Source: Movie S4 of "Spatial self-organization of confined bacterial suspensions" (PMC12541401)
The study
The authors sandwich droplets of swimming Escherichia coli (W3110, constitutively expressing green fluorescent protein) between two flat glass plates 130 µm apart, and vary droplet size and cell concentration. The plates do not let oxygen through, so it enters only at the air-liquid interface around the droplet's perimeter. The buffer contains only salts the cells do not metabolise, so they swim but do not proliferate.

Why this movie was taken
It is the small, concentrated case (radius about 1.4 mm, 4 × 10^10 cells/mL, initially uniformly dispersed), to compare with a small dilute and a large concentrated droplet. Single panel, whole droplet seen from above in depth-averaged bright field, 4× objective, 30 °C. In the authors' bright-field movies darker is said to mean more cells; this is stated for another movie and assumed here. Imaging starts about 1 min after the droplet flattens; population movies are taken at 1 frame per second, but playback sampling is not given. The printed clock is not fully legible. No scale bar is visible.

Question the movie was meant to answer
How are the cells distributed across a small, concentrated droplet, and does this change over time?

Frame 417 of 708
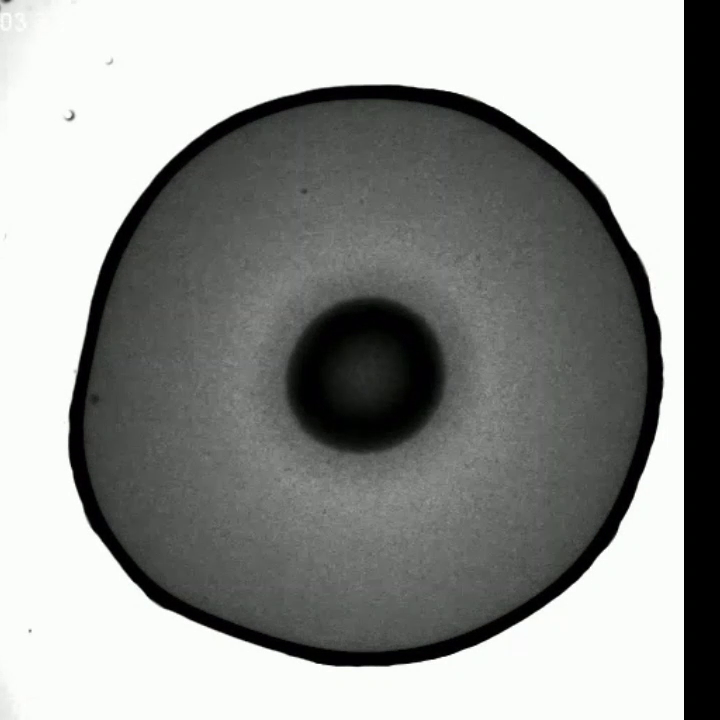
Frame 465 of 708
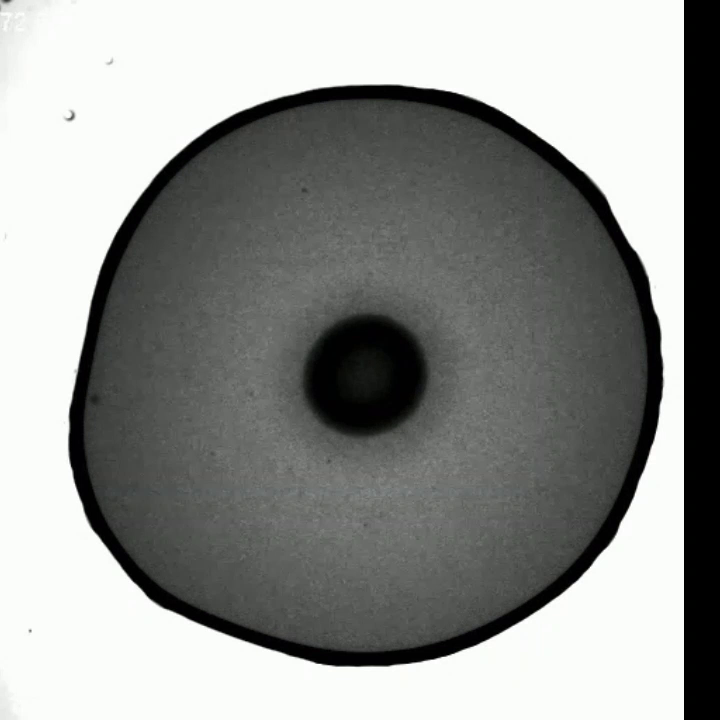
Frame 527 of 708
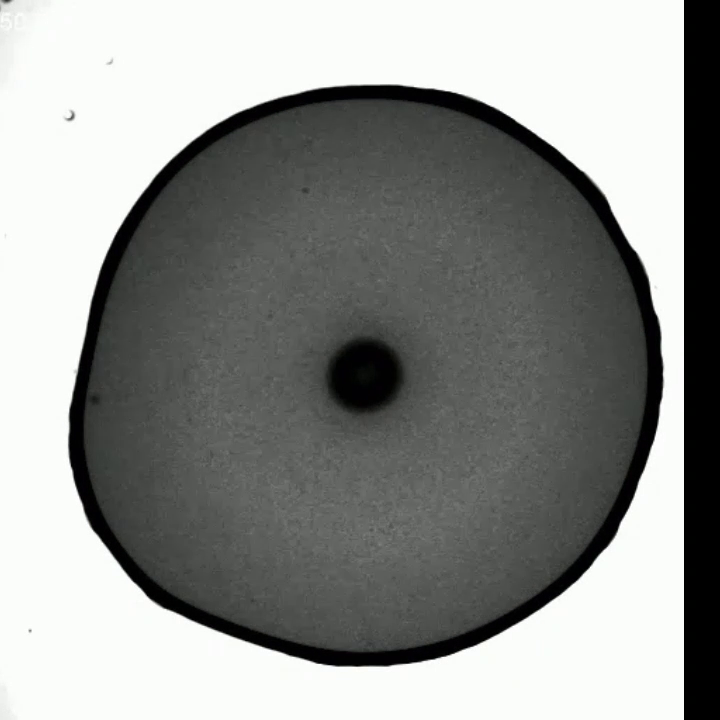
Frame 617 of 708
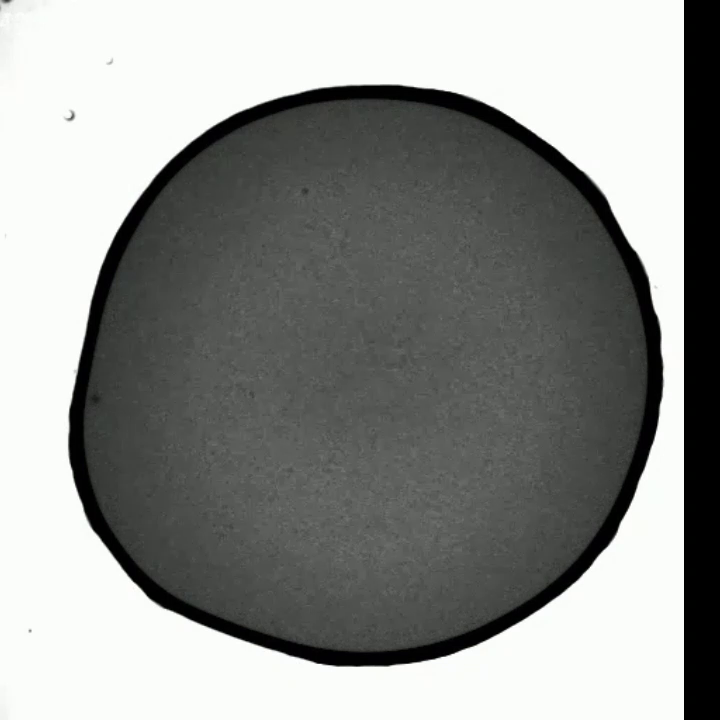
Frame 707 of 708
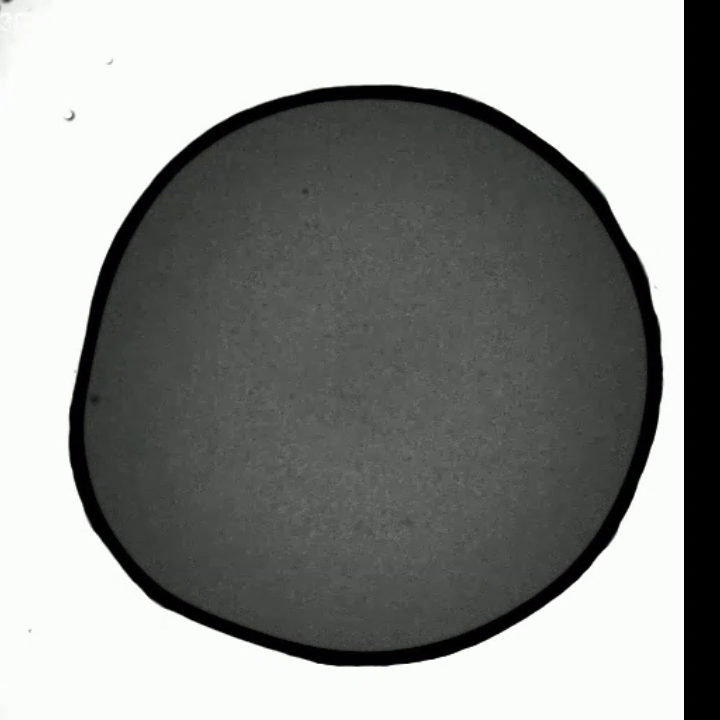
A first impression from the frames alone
The remixed population does not build a second core. Seen: the freshly loaded population is banded in frame 1 and has a clear core by frame 57, but after the core vanishes no ring or core returns for over 120 frames. Inference: the population has changed state and is not simply restored. Lower oxygen use per cell is likely, but weaker swimming, loss of a responsive subset, or adaptation in starved cells would also prevent a new core. One-way memory like this could be a general feature of non-growing, starved suspensions.

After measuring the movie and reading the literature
Starving bacterial droplet never rebuilds its airless core
In one packed E. coli droplet, after the airless centre dissolves the cells spread back almost evenly and no second centre forms for 17 minutes, which may mean each cell now uses less oxygen, although oxygen use was never measured directly.

The needed tests (reloading the cells, respirometry, a probe-free droplet) cannot be run here, and this is one droplet. What is seen is firm: while a core exists the radial brightness step is 22 to 39 grey levels; in all 22 frames sampled from 579 to 705 it is at most 1.4. Texture in the centre becomes fast-changing, as if cells swim again. At an inferred 7.7 s per frame the core-free window is 17 min. Mixing is incomplete: optical density is 1.03 at the centre and 1.44 near the edge, and the inner half is still slowly losing cells.

Non-return alone does not show a changed population. The authors' simulations, with constant physiology, also lose the core for good, and the paper plots the same end point as an aerobic steady state. The bare finding is ordinary and printed.

What gives the first reader's inference some support is where the cells are. In the simulation the interior ends nearly empty; in the droplet it keeps its starting optical density (0.996 overall, 0.92-0.97 in the inner half). At the paper's uptake rate these cells should again exhaust oxygen at the centre. In my recoded model with unchanged uptake they do so within 2 min; then a core half the droplet radius returns (published supply coefficient) or the interior empties (unlimited supply). With uptake cut three-fold and unlimited supply, oxygen stays near the published 0.45 of saturation. The oxygen movie shows the gradient near the edge falling about two- to four-fold.

Several results count against this reading. No supply setting I tried reproduced both the long-lived core and the measured edge oxygen. The reduced-uptake run predicts the middle refilling and the edge excess flattening, while the movie shows the reverse. Strong hidden enrichment under the dark rim (6x) would nearly remove the need for reduced uptake if only absence of a core is required. My probe readings at the centre disagree with Fig. 2A, and the probe signal is similar in an anoxic and a reoxygenated centre. Threefold faster oxygen diffusion fits late times as well as reduced uptake does, though fresh cells, equally dense and motile, did segregate.

Reduced oxygen use per cell remains my best reading, at about 50%. Its cause is untested. The droplet carries the oxygen probe (S4 and S5 match), so dye or light damage could mimic starvation. The only other droplet with core loss, in polymer, also shows no second core but ends with an emptied interior, so it neither repeats nor tests the claim.

Cells aged aerobically for 75 min before loading should form a smaller core or none if the reading is right; reloaded cells that segregate like fresh ones would refute it.

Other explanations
(a) Authors' mechanism, constant physiology: aerotaxis moves cells to the edge and a permanent aerobic state follows. About 30%. FOR: S9 and S12 never rebuild a core, so non-return by itself needs no memory; a persistent, growing edge excess is seen. AGAINST: those end with a nearly empty interior; the droplet does not. Untested: true cell number under the meniscus. (b) Higher effective oxygen diffusion from swimming. About 12%. FOR: D x3 gives 0.41-0.44 csat and D x2 gives 0.14-0.17, both without a core. AGAINST: the fresh droplet was equally dense and motile and still segregated; the SI argues the effect is small. (c) Probe or light damage. A possible cause within reduced uptake, not excluded: S4 is the S5 probe droplet. (d) Weaker swimming: about 3%; dilute-cell speed is constant for 5 h (SI Fig. S1 caption) and the centre looks motile. It was not measured in this droplet. (e) Window too short: unlikely; with unchanged uptake the model acts within 2 min. (f) Cell loss or dilution: unlikely; OD sum 0.996, paper <1%. (g) Display or OD artefact: about 5%.

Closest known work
PMC12541401 (source; opened) is nearest: same droplet, core loss, permanent aerobic state, explained by aerotaxis with constant uptake. Left as new: the untested reading that per-cell uptake falls, and the mismatch in final interior cell density between droplet and simulation. PMC7273699 (opened at passages only): carbon-starved E. coli, maintenance rate depends on earlier growth; no droplets, and no uptake falling over an hour in the passages read. PMC13639054 (abstract only): E. coli remodels expression in the first hours of starvation; nothing on oxygen patterns in the abstract. Six searches found no starvation-lowered respiration ending an anoxic core. Decline of endogenous respiration in starved E. coli is long known from memory (unchecked lead). Schwarz-Linek 2016, cited in the SI, was not opened.

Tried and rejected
Frozen or repeated frames: none. Cell loss: rejected by OD sum. Hidden rim: 3x in the outer 5% with unchanged uptake still empties the centre of oxygen and then of cells; 6x leaves a 1.9-fold fall if Fig. 2A is right, but almost none if only absence of a core is required, so not fully rejected. Aerotactic constant 7 vs 0.7 uM (text and Table S2 differ): unchanged uptake still empties the inner half to 0.16-0.27. Sharper motility switch: no change. Supply coefficient: uptake/3 at 5 um/s gives edge 0.56 and centre 0.03; uptake/5 gives 0.73 and 0.39, so the size of the fall is not fixed. S5 as replicate and S5 red as absolute oxygen: rejected. Checks returned no output and are not used. The final recoded-model runs used coarse convergence and no grid test.

